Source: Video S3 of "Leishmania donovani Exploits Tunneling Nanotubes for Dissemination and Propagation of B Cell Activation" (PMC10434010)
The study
The authors purify naive B cells from mouse spleen, expose them to parasites in culture, and examine how cells and parasites interact, including whether the B cells form membrane protrusions and what role direct contact has in B cell activation. The main parasite is the amastigote form of L. donovani; other parasite forms and species are used for comparison.

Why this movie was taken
It is the comparison with a different parasite species. Splenic B cells are incubated with Toxoplasma gondii tachyzoites (strain RH), which were grown in Vero cells, harvested and filtered before use. The movie is a single greyscale panel that appears to be transmitted light, with no fluorescent marker visible. From shape and size, the round cells are presumably the B cells and the smaller crescent-shaped bodies the tachyzoites; the frames carry no labels. There are 29 frames; frame interval, time after mixing and scale are not given.

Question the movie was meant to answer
How do B cells and tachyzoites behave when kept together, and do the B cells form membrane protrusions or connections with one another?

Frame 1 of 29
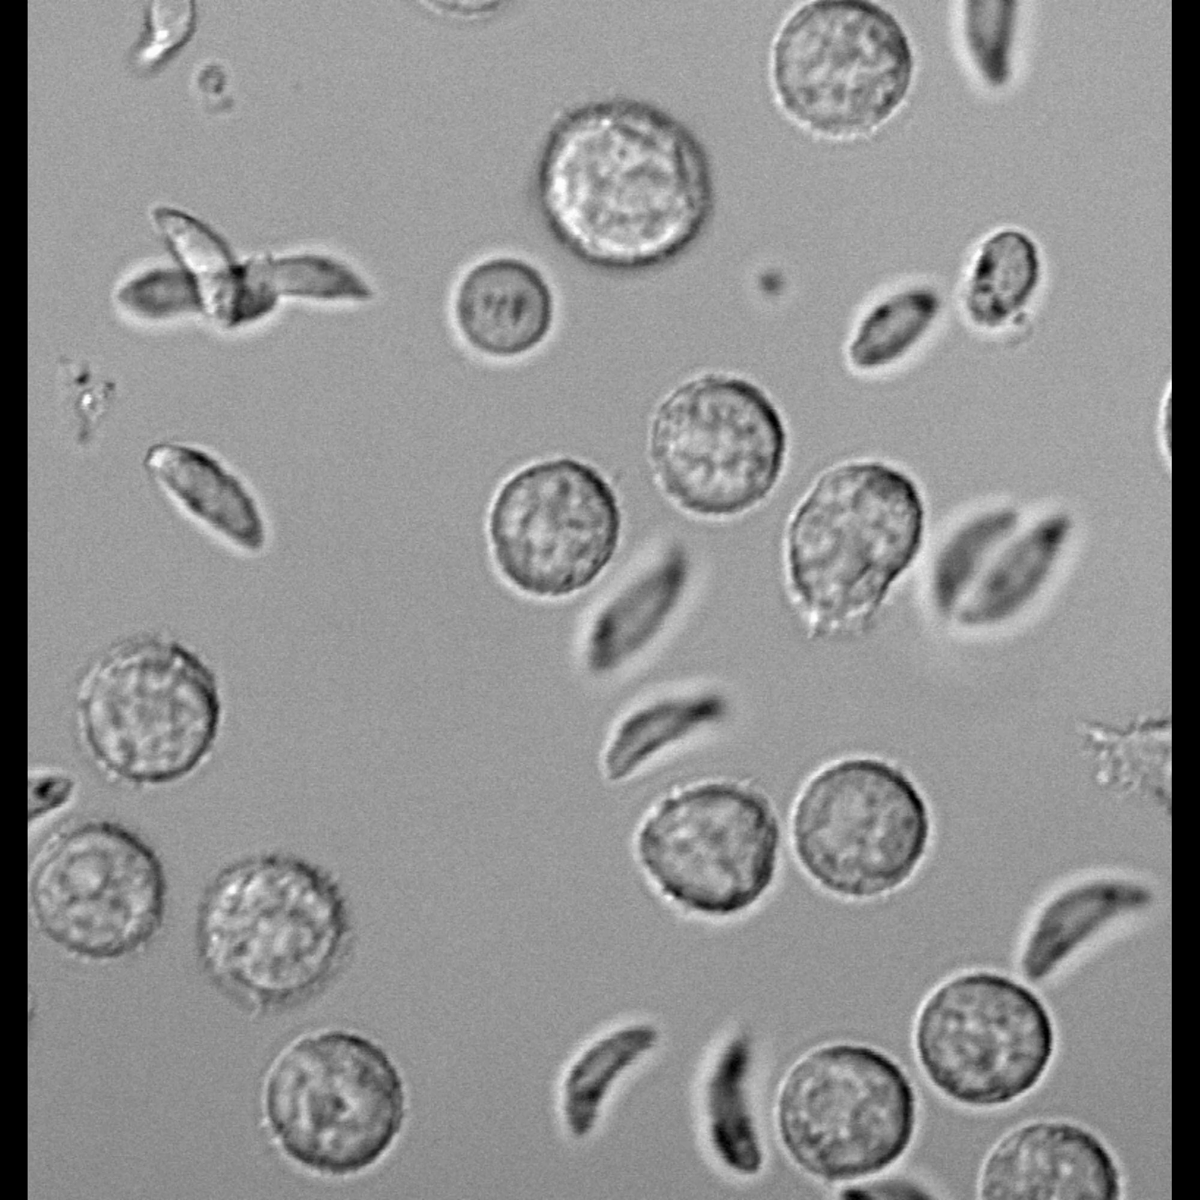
This culture pairs mouse splenic B cells with *Toxoplasma* tachyzoites, a parasite that, unlike a *Leishmania* amastigote, actively enters its host cell. From other work, a tachyzoite glides on an actin–myosin motor beneath its membrane, using secreted adhesins for grip, and pushes apical end first into a host cell in well under a minute, ending inside a vacuole. A resting naive B cell is a small sphere with a large nucleus, thin cytoplasm and short microvilli; a motile or activated one can polarise, ruffle and extend processes. The comparison tests whether this parasite also prompts B cells to form protrusions or link up.

At this point the two populations are mixed but largely separate. Most presumed B cells are round, with granular interiors and smooth or finely rough edges, as expected of unpolarised cells. One is pear-shaped, its narrow end frayed into small ruffles, probably a migrating cell's rear (uropod), though membrane damage is possible. The crescent-shaped tachyzoites are nearly as long as a B cell is wide and lie outside the cells, some close by; several cross in a cluster and two lie side by side. No parasite is clearly inside a cell, and no bridge joins two B cells. Motility cannot be judged from one frame.

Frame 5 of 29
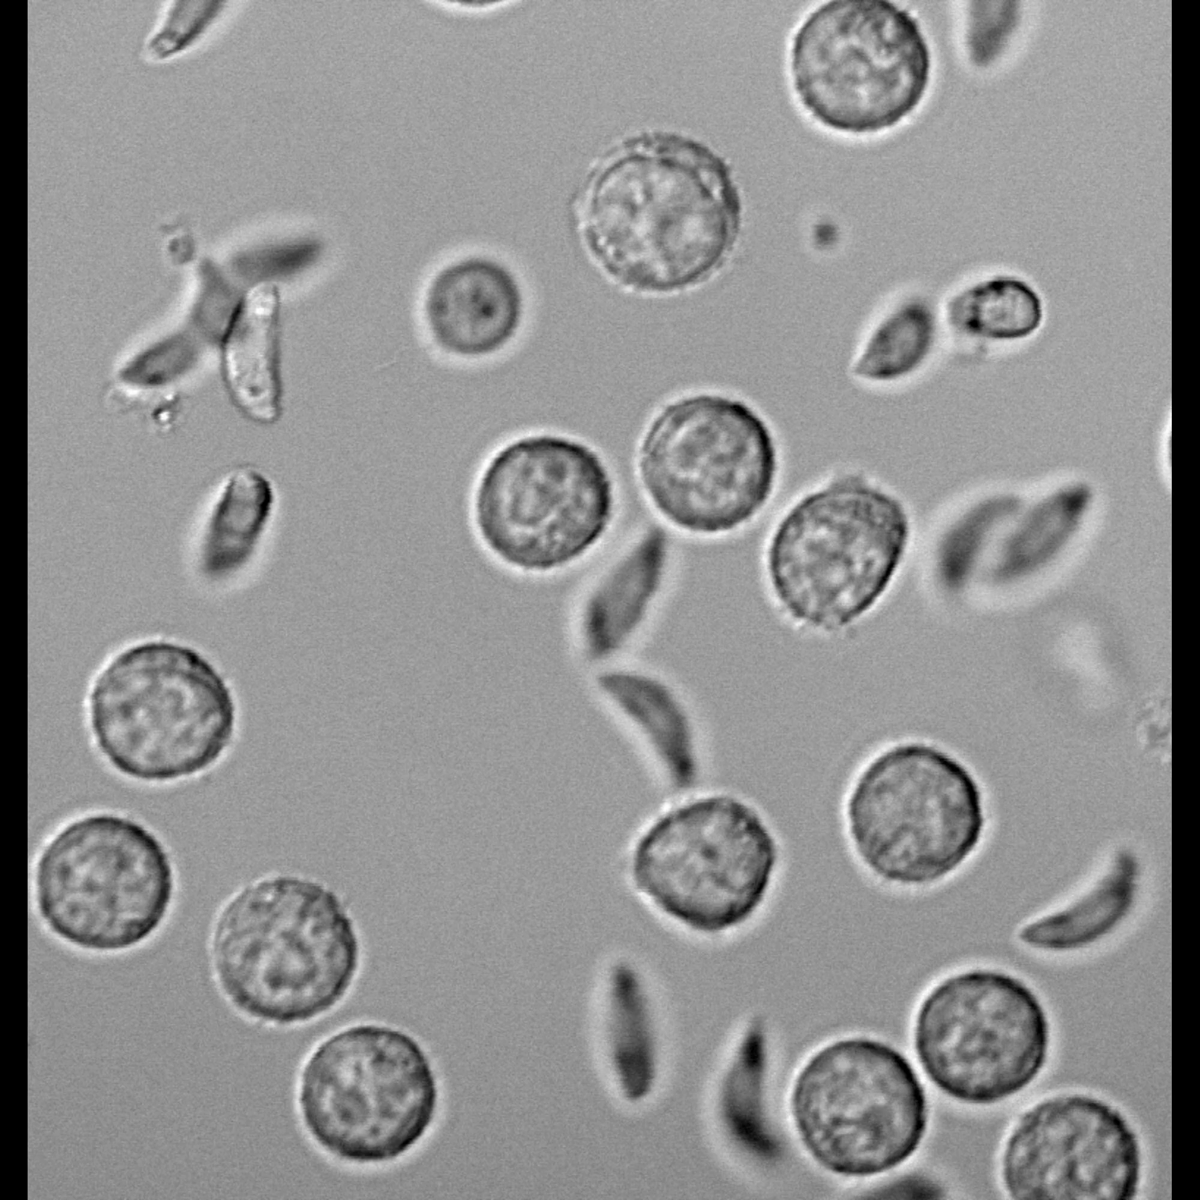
The tachyzoites turn and tilt but hardly travel, and none enters a B cell. One swings from lying obliquely beside the angular B cell to pointing its tip almost at that cell's edge; a lone parasite becomes foreshortened as it tips, and one member of the crossed cluster pivots aside. Sustained gliding should carry a parasite along a path, so these turns are probably Brownian tumbling of loosely settled bodies, although twirling in place is possible. The tip near the B cell could be a first touch or chance, with no sign of attachment or indentation.

The B cells also shift slightly in different directions, as loosely attached cells would: one neighbouring pair separates, leaving no strand between them, while three others draw closer without a bridge. The pear-shaped cell shortens: its frayed narrow end shrinks to a small fringe while a low ruffle rises at the opposite end. Activity at both poles fits a live cell remodelling its actin cortex, perhaps one losing a polarised, migratory shape, and makes membrane damage less likely, though rotation could change which edge is seen.

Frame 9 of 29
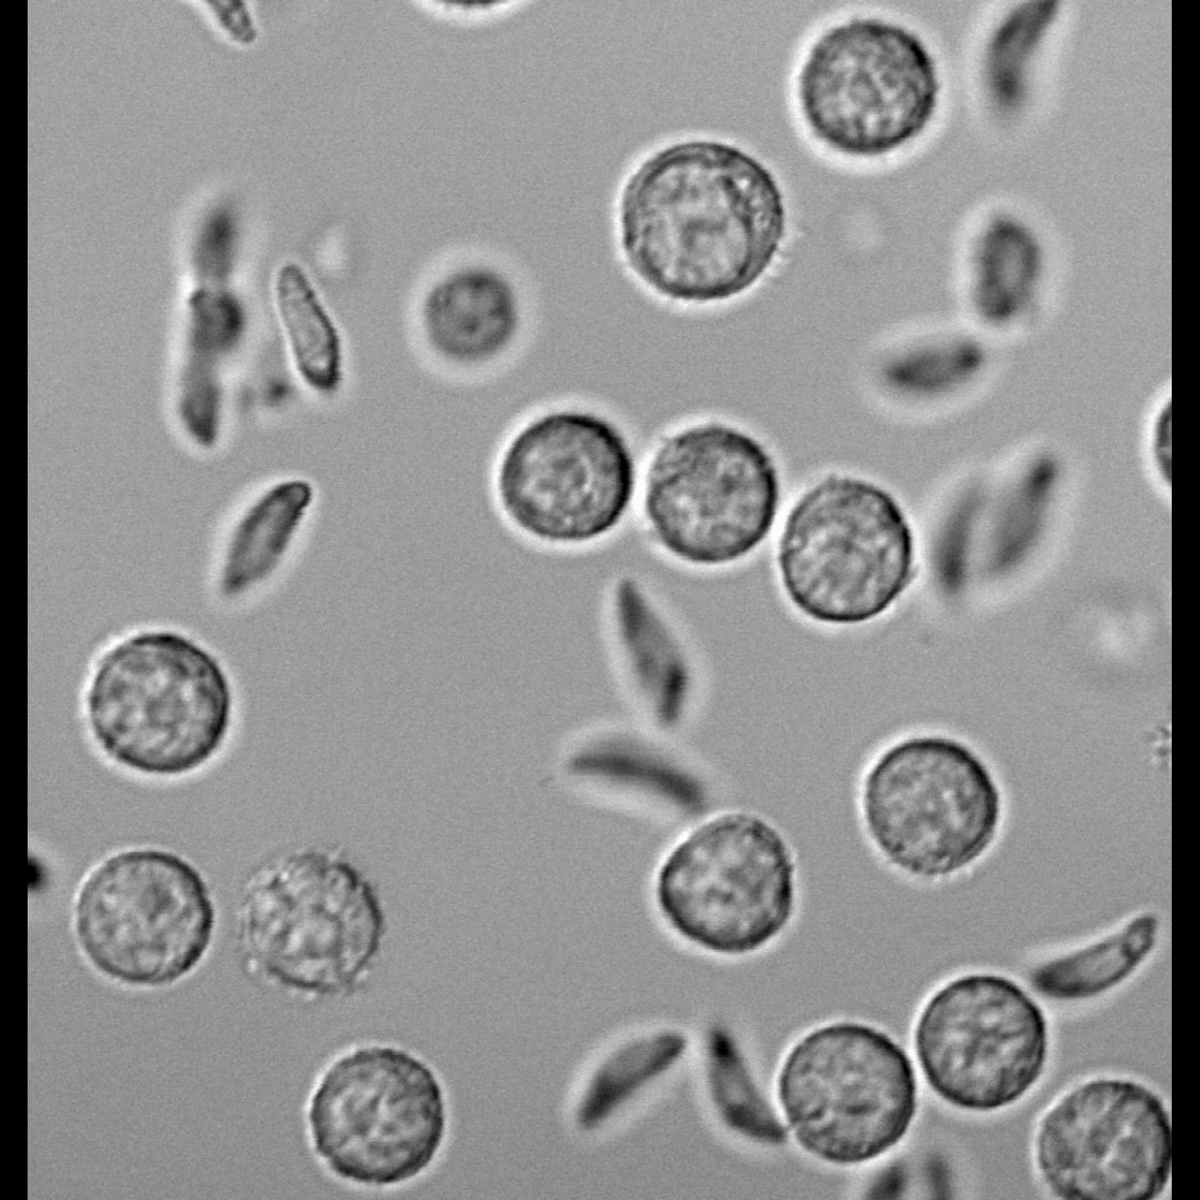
Several tachyzoites now meet B cells, but none goes on to invade. The parasite aimed at the angular B cell brings its tip up to the cell edge, then its body swings round while the tip stays close; by the end a narrow gap is visible and the whole crescent remains outside. A weak, short-lived adhesion could act as such a pivot, but so could chance contact during tumbling. Nothing suggests the tight constriction that a tachyzoite squeezes through during entry. The lone parasite tips almost end-on and flattens again without travelling, which favours passive tumbling over gliding.

Most B cells stay round. The formerly pear-shaped cell withdraws both its end fringe and the opposite ruffle and becomes nearly circular, as expected if both were reversible actin-supported structures. The angular cell briefly shows a fringed corner that then smooths. Short fringes on the large cell and a lower cell are probably microvilli, which show or vanish with focal height, so they are not clear evidence of activation. Three B cells line up closely, yet no bridge connects them.

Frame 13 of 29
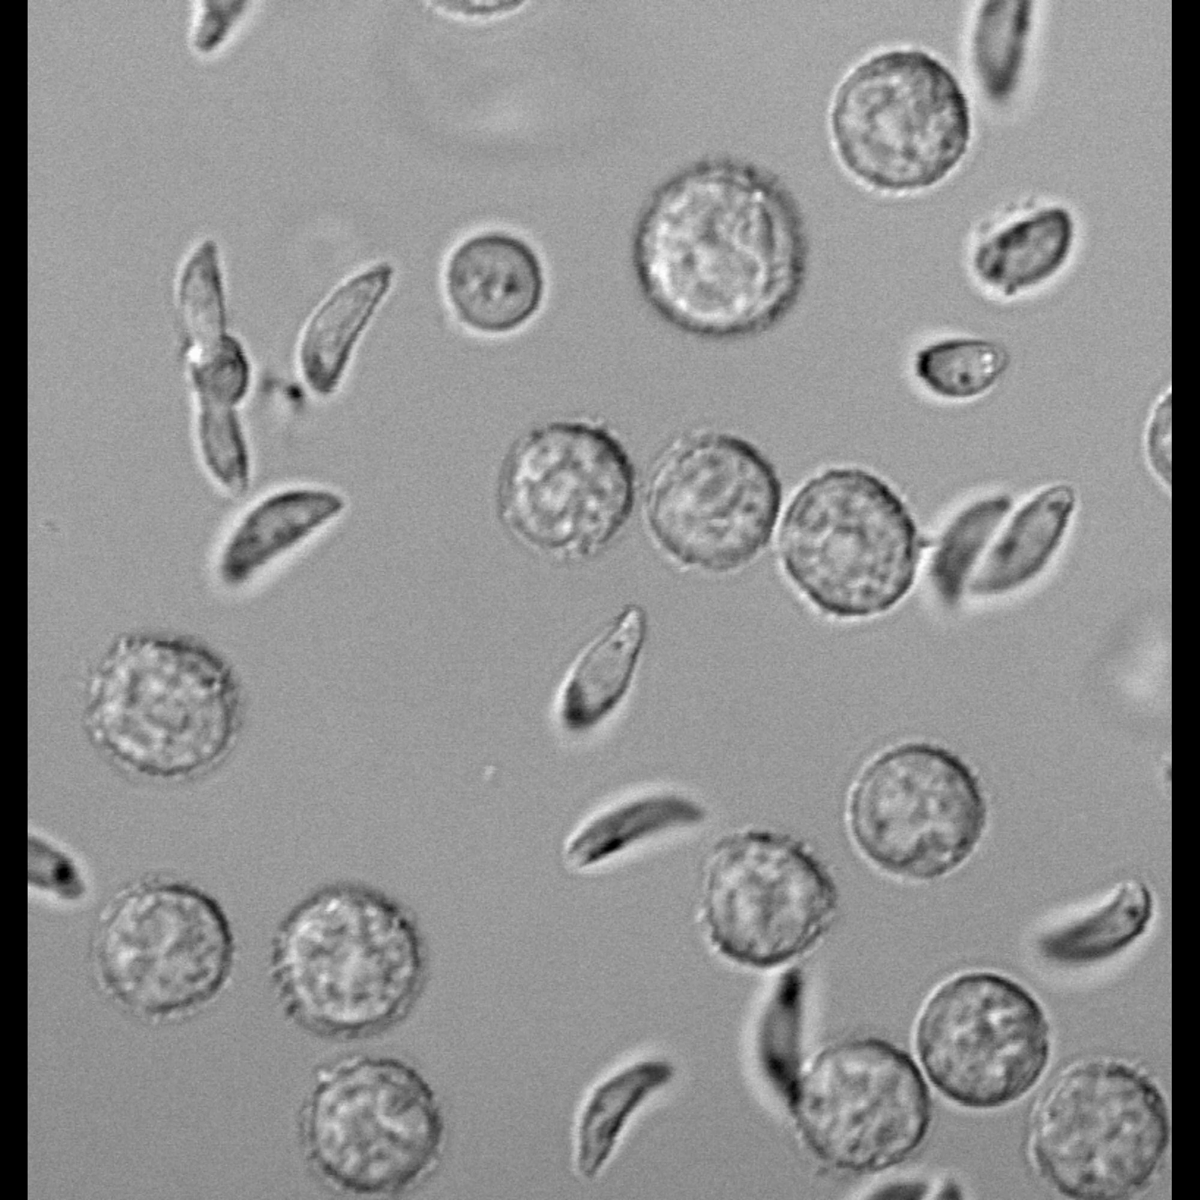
The clearest new feature is on the B cell at the end of the row of three: a short, thin projection toward a neighbouring pair of tachyzoites. It begins as a faint bump, persists through the later part of the interval and ends as a dark stub, roughly a seventh of the cell's width, almost touching the nearer parasite. It is probably a small actin-supported process or an adhesion tether, though trapped debris is possible. It points at a parasite, and no B cells become bridged.

Other contacts remain transient. The tachyzoite that had pivoted beside the angular B cell overlaps that cell's edge with its tip again, then the two part, leaving a clear gap and no visible strand. Another, beside the lower B cell, swings upright until its ends lie against two B cells, but stays outside both. Fringes come and go on many cells together, supporting microvilli seen at changing focus.

The parasite cluster is now clearly two crescents joined by their broader ends at a round body, tapered ends outward, and moving as one. This suggests sister tachyzoites still held by their basal ends to a residual body, as happens after division inside a host cell (PMC6785269), rather than chance crossing.

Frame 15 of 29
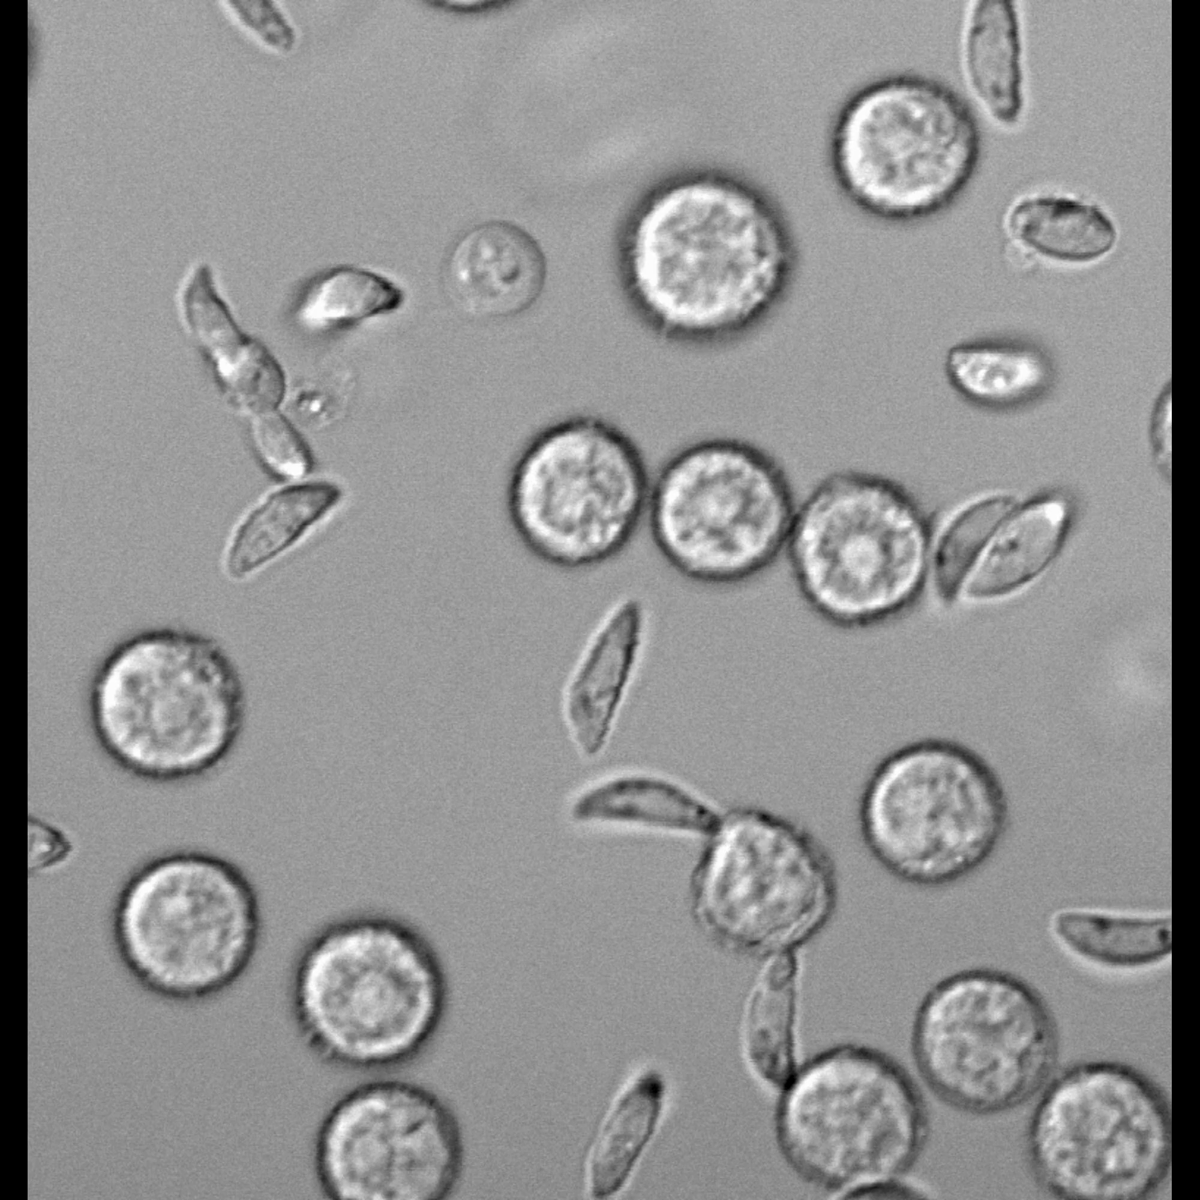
The angular B cell now touches tachyzoites at opposite ends and changes shape. It draws out into a blunt taper as the parasite that has repeatedly met it returns, and that parasite's tip then meets the tapered shoulder; the upright parasite touches its other end. Local adhesion pulling on a soft cortex could do this, but the taper precedes clear contact and this cell was angular from the start, so its own cortical activity, or rotation of an uneven cell, is at least as likely. The upright parasite's lower tip stays on the lower B cell while its upper end leaves and regains the angular cell, suggesting an adhesive pivot. Neither parasite constricts or enters.

The stub on the row's end cell disappears as the nearer tachyzoite closes against it. A shortening process or tether would fit, but the focal plane shifts through the cells at the same moment and could hide it, so its nature remains open.

The joined tachyzoites turn and bend together about their round body, supporting a physical link. The lower B cell touches a neighbouring B cell, then separates without a visible bridge.

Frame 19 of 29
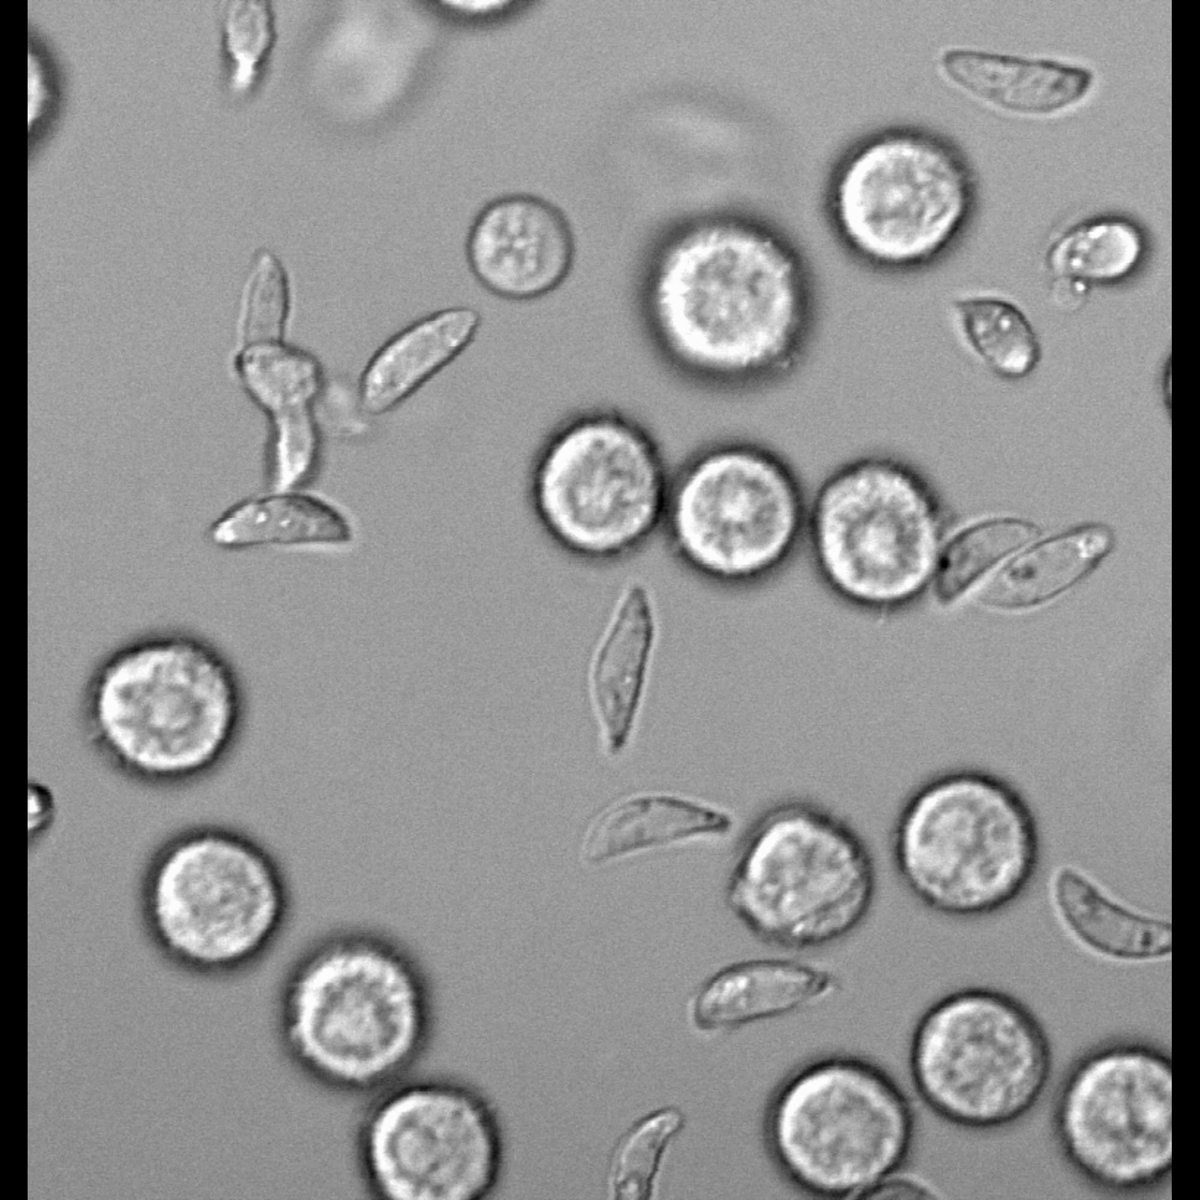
The B cells separate contacts that hold from those that do not. The row's end cell stays against its tachyzoite pair throughout, even as it pulls away from the central B cell and leaves a clear gap with no strand. The contact survives that movement, so surface adhesion is more likely here than chance proximity. A dark spot on the contact side lies within the nearer parasite's outline from the start, so it is probably a granule in the parasite rather than a tether. Neither parasite indents or enters the cell. Fine hair-like processes show on the end cell's lower margin, where no parasite touches it, probably microvilli or thin filopodia.

The angular B cell loses both tachyzoites early. It remains tapered for a time, then the taper relaxes while a small corner persists on another side, so the parasites' pull was not needed to maintain its shape; this favours cortical activity or rotation. The formerly upright parasite also leaves the lower B cell and turns nearly flat between the two, so any adhesive pivot was weak and reversible.

The joined tachyzoites keep their round body, while another crescent swivels at one end. No bridge links the B cells.

